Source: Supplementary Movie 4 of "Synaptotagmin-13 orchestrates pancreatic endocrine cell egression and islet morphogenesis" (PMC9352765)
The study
The authors use knockout mice, cultured cells and single-cell RNA data to test what Syt13, an atypical member of a membrane-trafficking protein family, does in mouse endocrine cells as they leave the ductal epithelium to form islets.

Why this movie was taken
It is the Syt13 knockout half of a pair; Movie 3 is the control. Clusters of primary cells from E14.5 embryonic pancreata (Ngn3-Cre; ROSA26 mTmG lineage tracing, crossed to Syt13 knockout) were plated in 2D on thin Matrigel and imaged from one day later. Left: Tomato (shown magenta) marks cells without Cre recombination; GFP (green) marks the Ngn3 endocrine lineage. Right: computer segmentation masks of tracked cells, coloured by cell, with their track lines. Printed clock 00:00 to 24:00 h; 79 frames, so about 18 min apart if evenly spaced (Methods say 15 min). Scale bar 50 µm.

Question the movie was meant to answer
How do the shape, size and movement of endocrine-lineage cells lacking Syt13 behave over time in culture?

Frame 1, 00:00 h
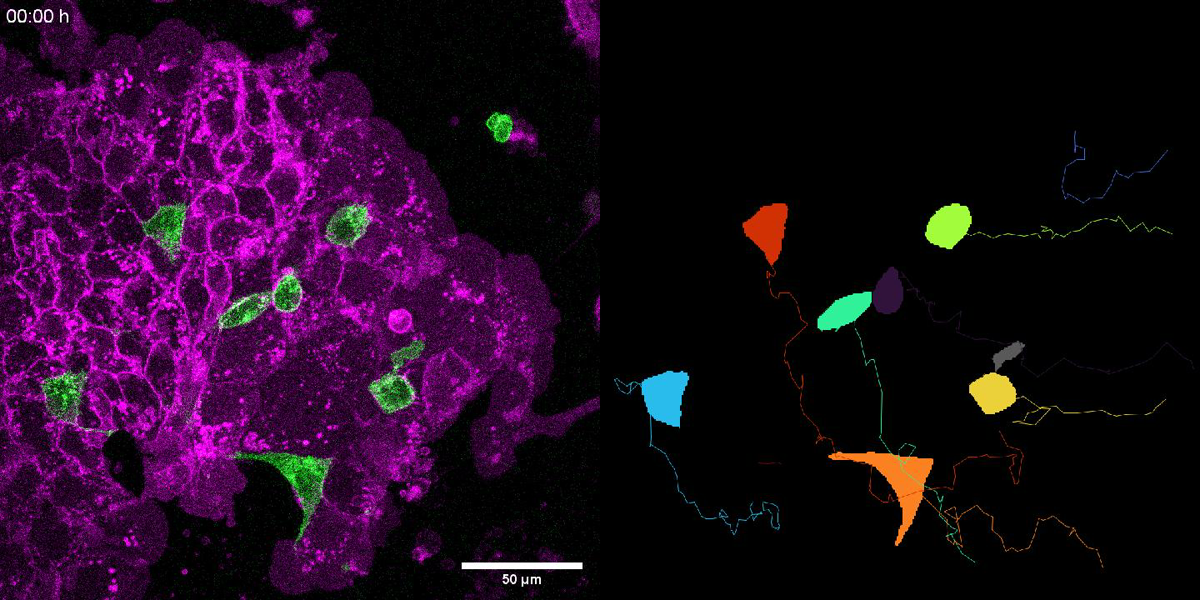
The mouse embryonic pancreas makes its endocrine cells from a ductal epithelium. Progenitors that switch on Ngn3 normally shrink their apical surface, loosen from their neighbours, leave the duct and later gather into islets. This requires membrane and adhesion proteins to be redistributed, so a trafficking protein such as Syt13, a synaptotagmin that lacks the usual calcium-binding residues (PMC8620464), could plausibly contribute. The experiment asks how endocrine-lineage cells change shape, size and position without it.

One day after plating, the knockout cluster is a coherent sheet. Tomato outlines tightly packed cells in its interior, while broad, faint cells at the margin have probably flattened onto the Matrigel. Eight GFP-positive lineage profiles sit scattered among them, mostly single, and another lies outside the sheet. The embedded ones have a bright Tomato-positive rim, but where the outer cell and the cell at the lower edge face open space their membrane carries little Tomato. The rims therefore probably belong largely to abutting neighbours, although some old Tomato left after recent recombination is possible. Their shapes already differ: some are compact or oval, one is spindle-like beside a rounded neighbour, and one at the lower edge extends two long tapering processes, suggesting active protrusion and adhesion. GFP reports Ngn3 ancestry, so hormone status remains unknown. The track lines appear already drawn for the coming period, so nothing here yet shows movement, and any Syt13 effect needs the control.

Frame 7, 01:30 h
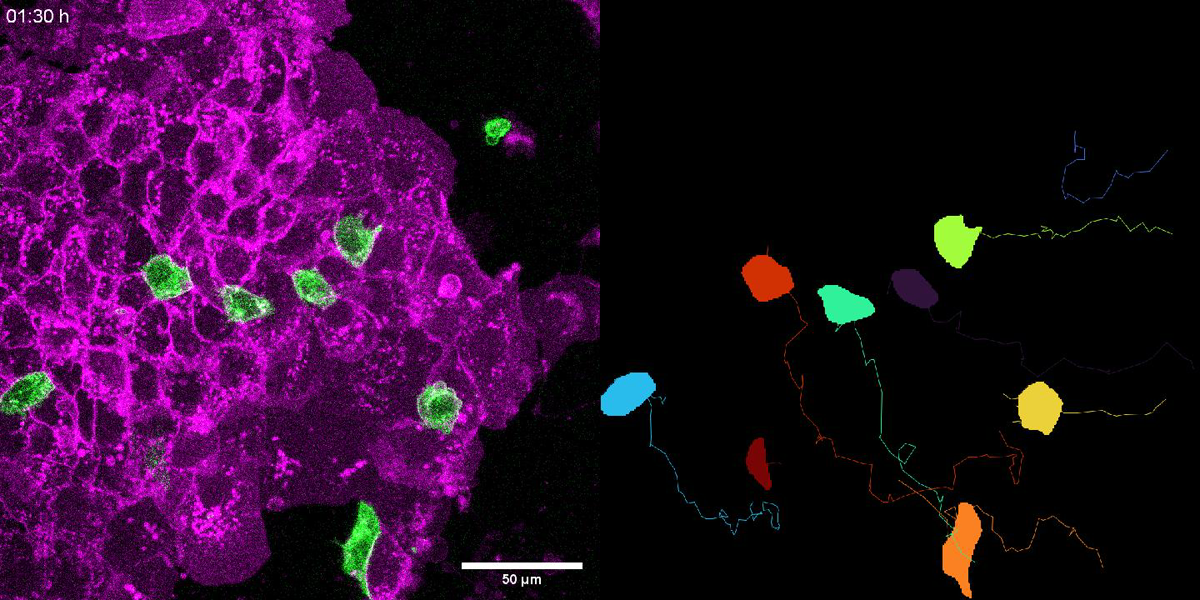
The knockout endocrine-lineage cells are reshaping and changing position within a sheet that is itself moving. At the lower margin, the long-processed cell loses its inward process within the first 15 minutes as a gap opens beside it, leaving a faint strand that looks like a retraction fibre. It then becomes a spindle and shortens. That arm was therefore probably a stretched attachment rather than an advancing protrusion, as I first suggested. Meanwhile the Tomato-positive sheet spreads over the small neighbouring hole.

Inside the sheet, the spindle-shaped cell parts from its rounded neighbour by about 00:30 h, becomes compact by 01:00 h, then turns angular again, so these cells can still remodel cortex and contacts without Syt13. Several GFP-positive cells shift 15–20 µm, but surrounding Tomato cells rearrange too, so being carried along could explain much of this. They remain separated by Tomato-positive cells, with no lasting clustering yet. The faint profile beside the outer cell is gone by 00:15 h, perhaps a process or fragment.

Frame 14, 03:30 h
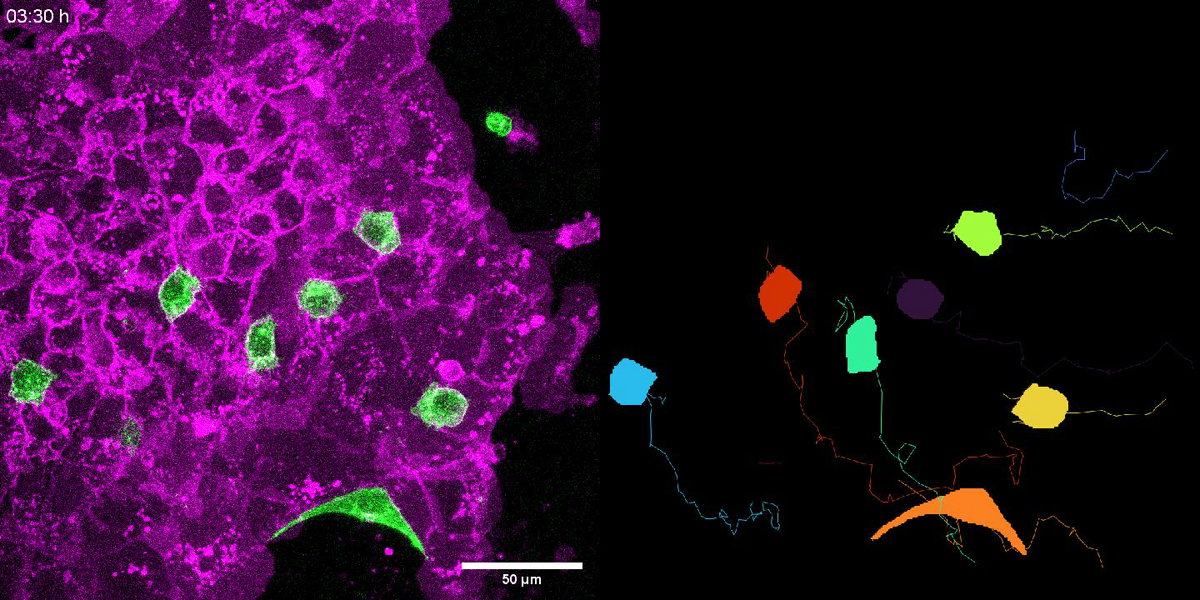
The margin of the knockout sheet goes through a contraction and respreading cycle, showing how strongly the surrounding cells can drive endocrine-lineage movement. By 01:45 h the Tomato-positive edge pulls into a concave arc. By 02:00 h it has retreated tens of micrometres, leaving thin strands that look like retraction fibres and separating from an outer cell. Detachment under actomyosin tension is a likely cause, though tension was not measured. By 02:45 h the edge has respread. The GFP-positive cell near it is squeezed angular, rounds up, then forms small blebs or protrusions, ending almost where it began. This supports passive carrying.

The lower spindle shortens, then reorients along the gap by 02:00 h. It becomes a crescent about 65 µm long, probably anchored at its tips with tension bowing its free edge. An inner GFP-positive cell shifts about 18 µm toward the gap, but the lineage cells remain unclustered. The faint lower profile loses its mask, although weak GFP persists nearby, so this is not evidence of cell loss.

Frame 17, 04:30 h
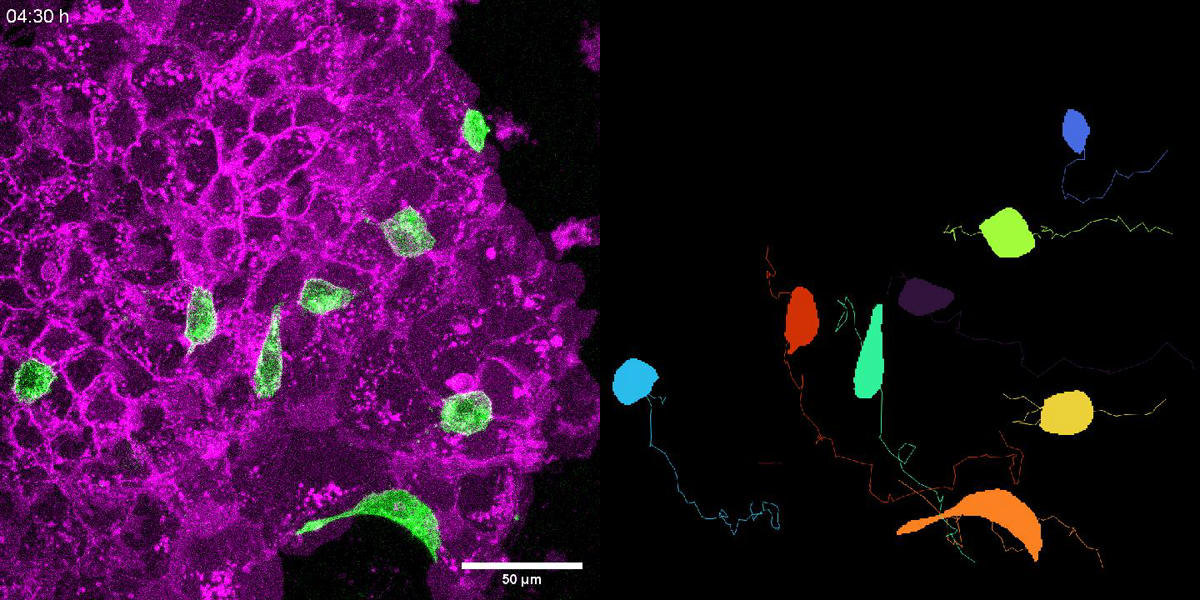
Several knockout endocrine-lineage cells are polarising, so losing Syt13 does not prevent them from breaking symmetry. The inner cell that had shifted toward the lower gap stretches from about 24 to over 40 µm by 04:00 h, while its neighbours change less. By 04:30 h it is a teardrop, with its body toward the gap and a thin tail pointing inward. This resembles a migrating cell with a trailing process, although it has barely advanced and could be squeezed between neighbours. The cell to its inner side also elongates, shifting about 14 µm the same way, mostly after 04:00 h.

The crescent cell becomes lopsided: its inner tip draws in about 10 µm and its bulk shifts toward the other end, probably as adhesion weakens at the inner tip.

Nearer the outer margin, two GFP-positive cells move 11–12 µm outward as the sheet spreads, consistent with passive carrying. The isolated outer cell moves inward, elongates and meets the advancing margin by 04:30 h, when its mask appears. The lineage cells remain separate.

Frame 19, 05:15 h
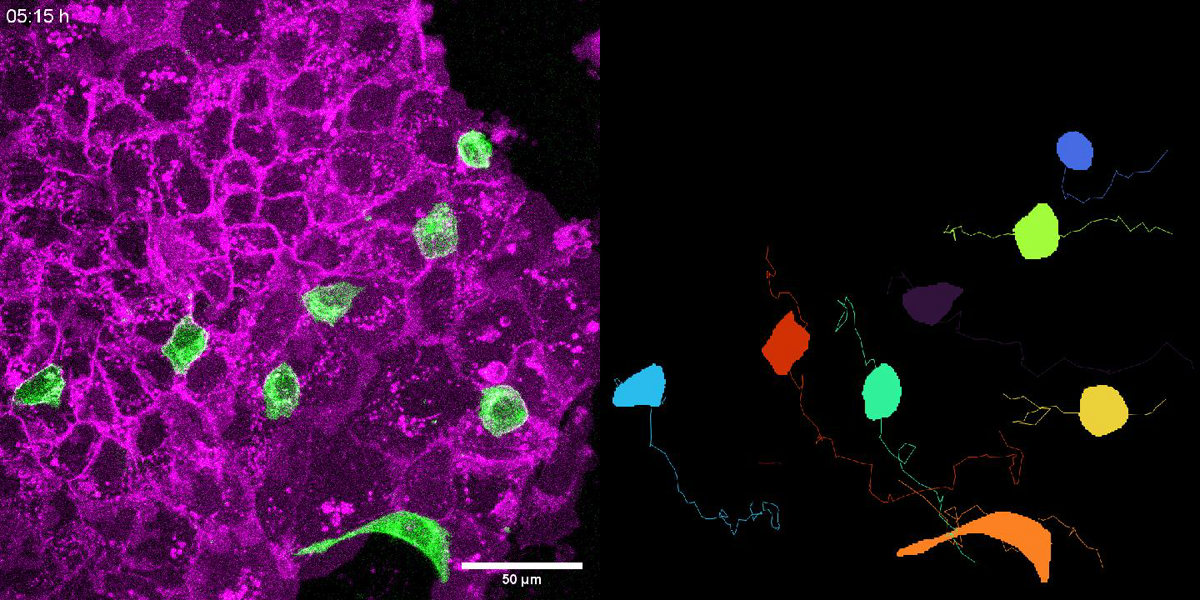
The teardrop-shaped knockout cell draws in its tail, which supports the earlier reading of a migrating cell with a trailing process. It shortens only slightly by 04:45 h, but by 05:15 h it is a compact oval about 23 µm long. Its rear has come forward roughly 25 µm while its front gained only about 8 µm. This fits rear adhesions releasing and the cortex contracting, so these steps can apparently still occur without Syt13. Passive release from squeezing neighbours remains possible, because the crescent cell and the sheet edge also advance about 9 µm into the lower gap.

The neighbour on its inner side slants and elongates, then becomes angular, moving about 12 µm obliquely inward. The innermost cell changes from round to wedge-shaped with little displacement, so shape change and travel are partly uncoupled.

Near the spreading outer margin, two lineage cells shift 12–15 µm outward, again consistent with carrying. The cell that met the margin rounds up there. No GFP-positive cells have joined.

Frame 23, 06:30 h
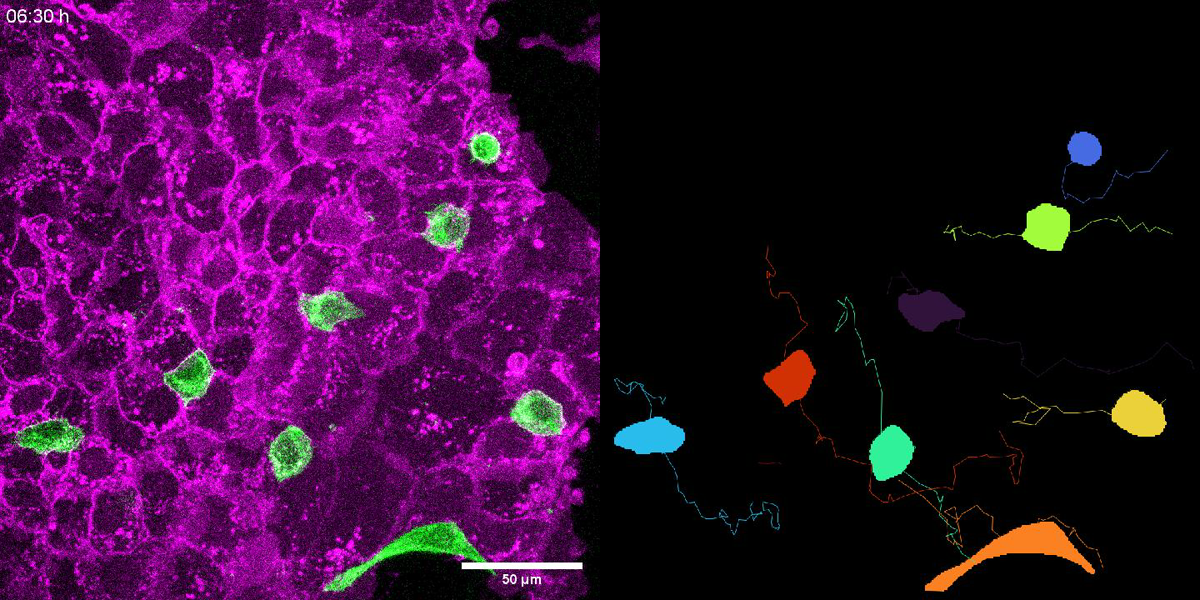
Knockout endocrine-lineage cells can still move their whole bodies, at unequal rates, through a sheet that is also rearranging. The former teardrop cell travels about 25 µm toward the lower gap. Nearly half comes by 05:30 h, when it turns triangular and its front and rear advance together; it then slows and is oval again by 06:30 h. After the tail withdrawal, this strengthens the case for migration.

Its two inner neighbours move the same way by about 20 and 14 µm, the innermost flattening into a spindle, whereas the central GFP-positive cell shifts only about 3 µm and keeps a tapered outer end. A regional flow toward the gap may therefore combine with each cell's own motility. The crescent cell slides outward as its lopsided shape broadens into an arch, probably as its end attachments shift.

At the outer margin, thin Tomato-positive cells spread past the small, round lineage cell, which moves only about 4 µm, so spreading does not carry every cell equally. The lineage cells remain separate.

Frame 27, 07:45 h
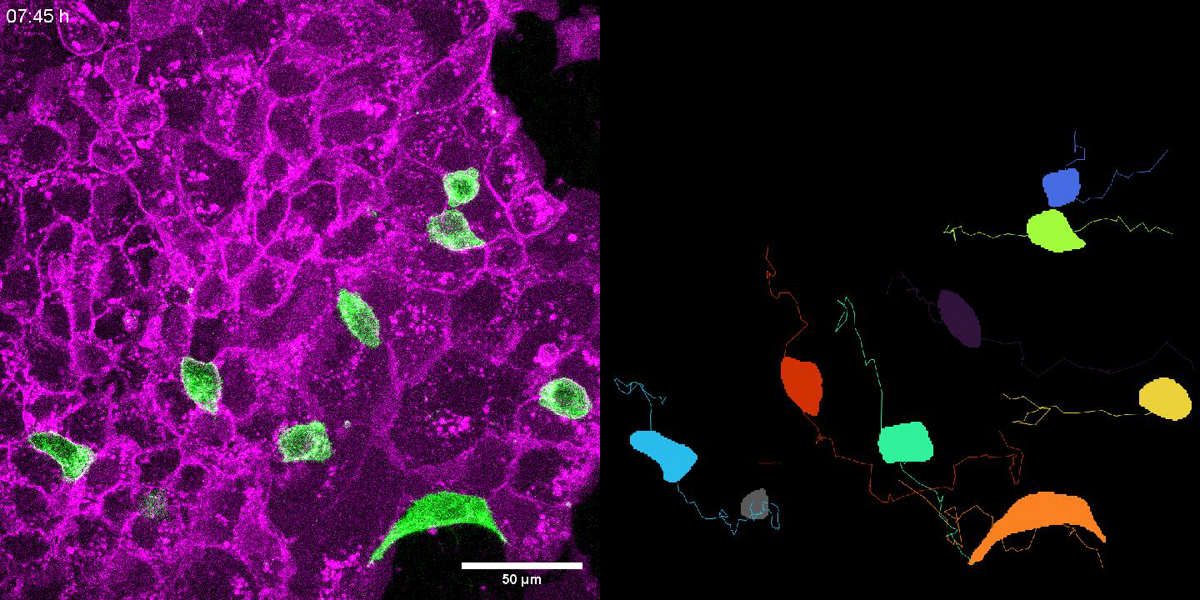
Two knockout endocrine-lineage cells come together near the outer margin, the first close pairing here, so approach remains possible without Syt13. The small round cell becomes triangular by 07:00 h and points a process inward by 07:15 h. It then turns compact beside its neighbour, having moved about 19 µm while that neighbour shifted under 5 µm. The process preceding the body suggests active migration, and the surrounding Tomato-positive cells move only about 7 µm, mostly the opposite way, so flow alone cannot explain it; local squeezing remains possible. Adhesion is not established.

The lower gap reopens, and the crescent cell retreats about 20 µm with the edge, its inner tip drawing in. The former teardrop cell stalls, reshaping repeatedly, and ends slightly farther from the gap; its earlier advance thus probably depended partly on regional flow. The central cell rounds up, then elongates along a new axis, shifting about 13 µm.

Deeper inside, a small hole opens by 06:45 h, widens by 07:00 h and is covered by 07:15 h. Beside it lies the weakly GFP-positive profile seen earlier. It has stayed faintly visible in this area and becomes clear again by 07:15 h, so it is more probably an existing cell returning to focus or to the surface than new reporter expression.

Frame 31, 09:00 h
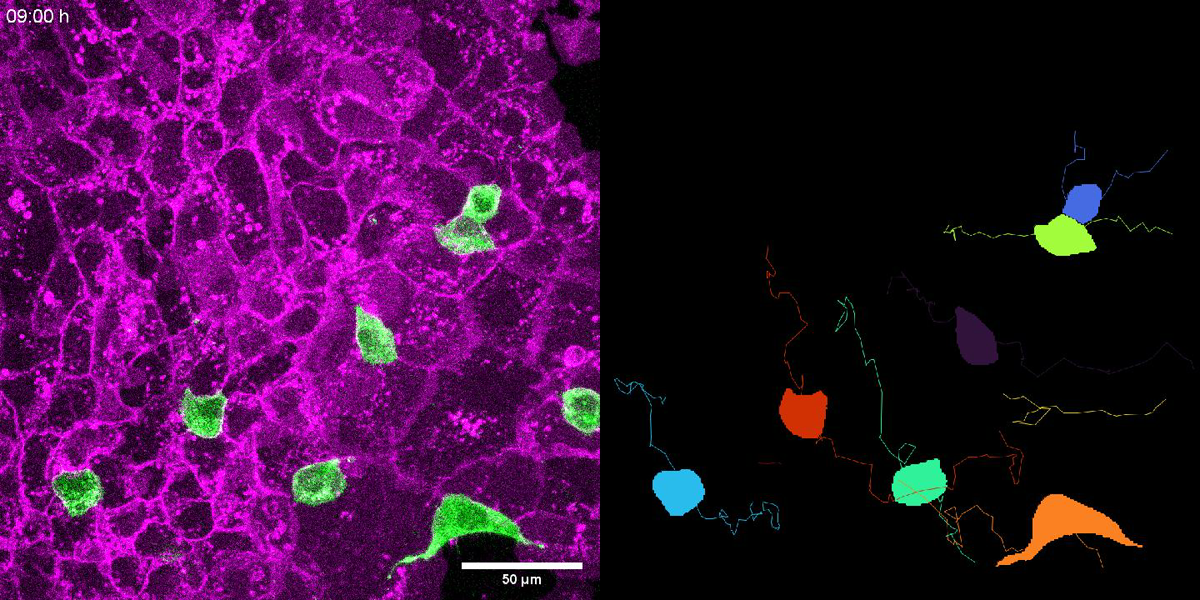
The inner knockout endocrine-lineage cells resume moving, mostly in a shared direction toward the lower side. The former teardrop cell narrows, then travels about 17 µm and rounds up, while its two inner neighbours shift about 12 and 16 µm and become compact. Even the faint GFP-positive profile drifts the same way, favouring regional flow. A broad Tomato-positive cell nearer the gap stays almost still, so the lineage cells probably slip past it, helped by flow, their own motility or both.

Tomato-positive cells spread into both gaps. The crescent cell slides about 13 µm outward as its body gathers centrally and its inner end thins into a tail, probably because adhesions shift at both ends.

The pair near the outer margin stays together for over an hour, despite a narrow separation around 08:15 h, and contacts again by 09:00 h. Persistence makes adhesion more plausible, though confinement could also hold them together. The outermost lineage cell loses its mask on reaching the field edge, but remains visible.

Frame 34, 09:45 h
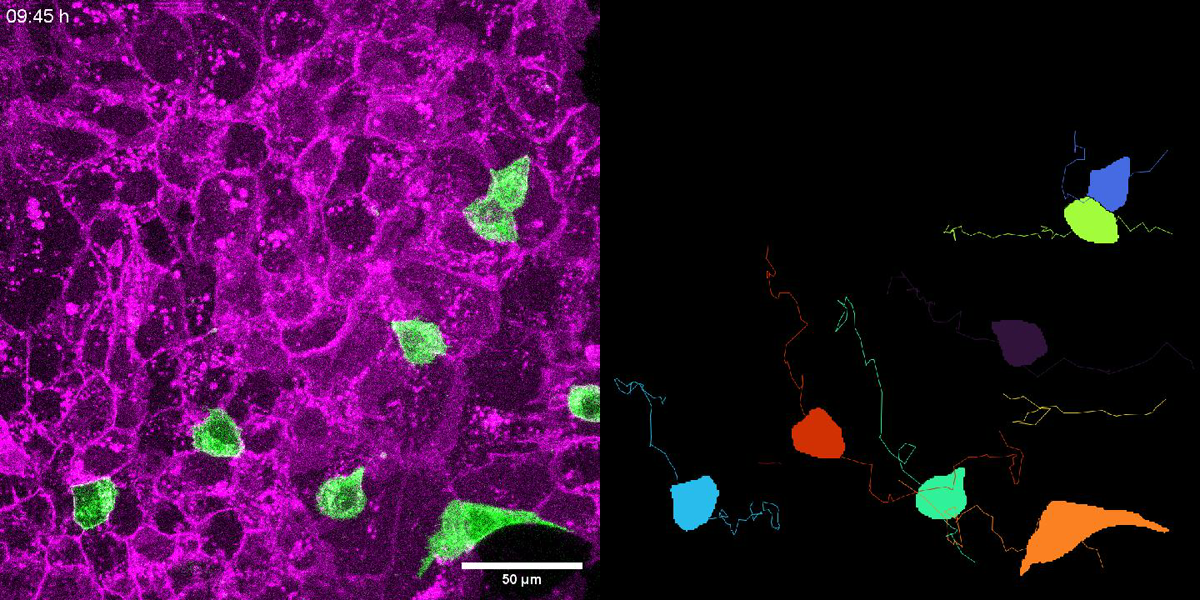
The knockout lineage cells now mostly shift outward, but by unequal amounts, which fits a regional flow of the sheet plus local slippage or motility rather than one rigid movement. The central cell travels farthest, about 18 µm at a fairly steady pace, turning from tapered to triangular, then oblong, then compact. The former teardrop cell and its two inner neighbours move only about 8–11 µm, outward and toward the lower gap.

The pair near the outer margin moves about 13 µm outward and stays in contact, even as the upper cell stretches away from its partner. That makes cell–cell adhesion more plausible without Syt13, although Tomato-positive cells spreading into the nearby marginal gap could carry both together.

The former teardrop cell narrows to a point by 09:15 h, then rounds up while keeping a short process, probably a remaining attachment.

The lower gap widens again. Along it, the crescent cell's thin inner tail thickens into a broad foot while its outer arm extends about 10 µm, suggesting that both ends remain anchored and the smooth edge between them is under tension.

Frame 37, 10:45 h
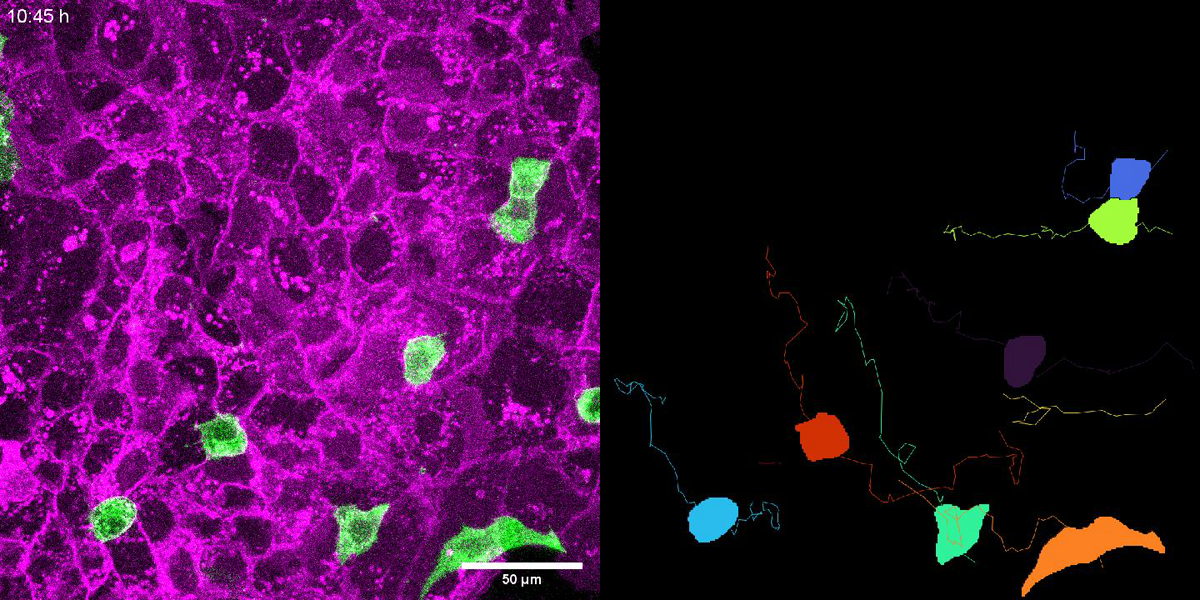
The knockout sheet keeps flowing outward and into the lower gap, carrying lineage cells unequally. The former teardrop cell moves farthest, about 17 µm toward the lower side, stretching by 10:30 h and then turning four-cornered. Its short process travels with the body, so it was not a fixed anchor as I suggested; it is more probably a trailing tail or a link to moving neighbours. Its adjacent inner neighbour shifts only about 2 µm, pointing outward at 10:30 h before turning compact, although the Tomato-positive tissue around it moves about 13 µm outward. That difference favours local slippage or holding by adhesion over uniform carrying.

The outer pair moves 8–10 µm outward. Its cells are joined by a narrow neck at 10:15 h that broadens by 10:45 h, so the contact withstands reshaping, strengthening the case for adhesion without Syt13.

The crescent cell advances about 9 µm as the gap shrinks, its bulk spreading into its outer arm. An untracked GFP-positive profile, already glimpsed at the inner field edge at 09:15 h, returns by 10:15 h and extends farther into view by 10:45 h, probably carried in by the same flow.

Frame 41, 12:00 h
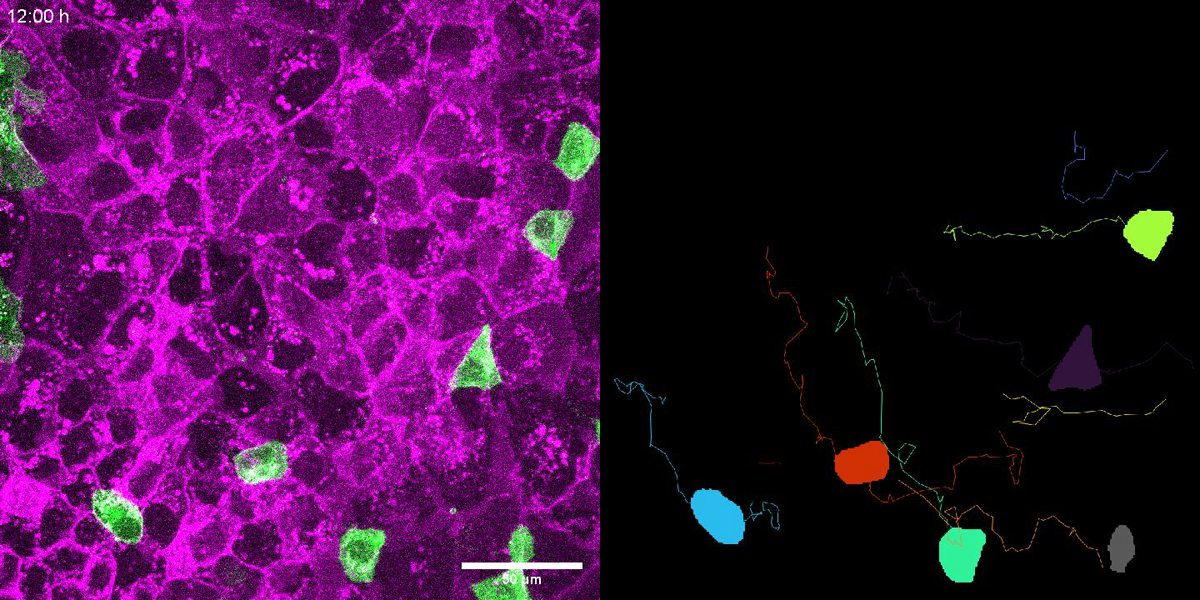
The pair of knockout lineage cells near the outer margin comes apart, so their contact was reversible rather than the start of a stable cluster, weakening my case for firm adhesion. They still touch at 11:00 h, but by 11:30 h Tomato-positive tissue lies between them. The upper cell moves about 23 µm outward and its partner about 15 µm, so unequal pulling or motility probably broke the bond.

The central cell turns triangular by 11:30 h, then travels most of its 22 µm outward. Its tip points across its path, suggesting a stretched attachment more than a leading process. The innermost cell elongates almost in place, while its neighbour shifts about 19 µm.

The lower gap closes over, and the crescent cell pulls in its arms, becoming star-shaped as its taut free edge disappears. By 12:00 h two adjoining GFP-positive profiles remain at the field edge; a constricted process seems as plausible as division. More untracked lineage cells enter from the inner side, consistent with continuing outward flow.

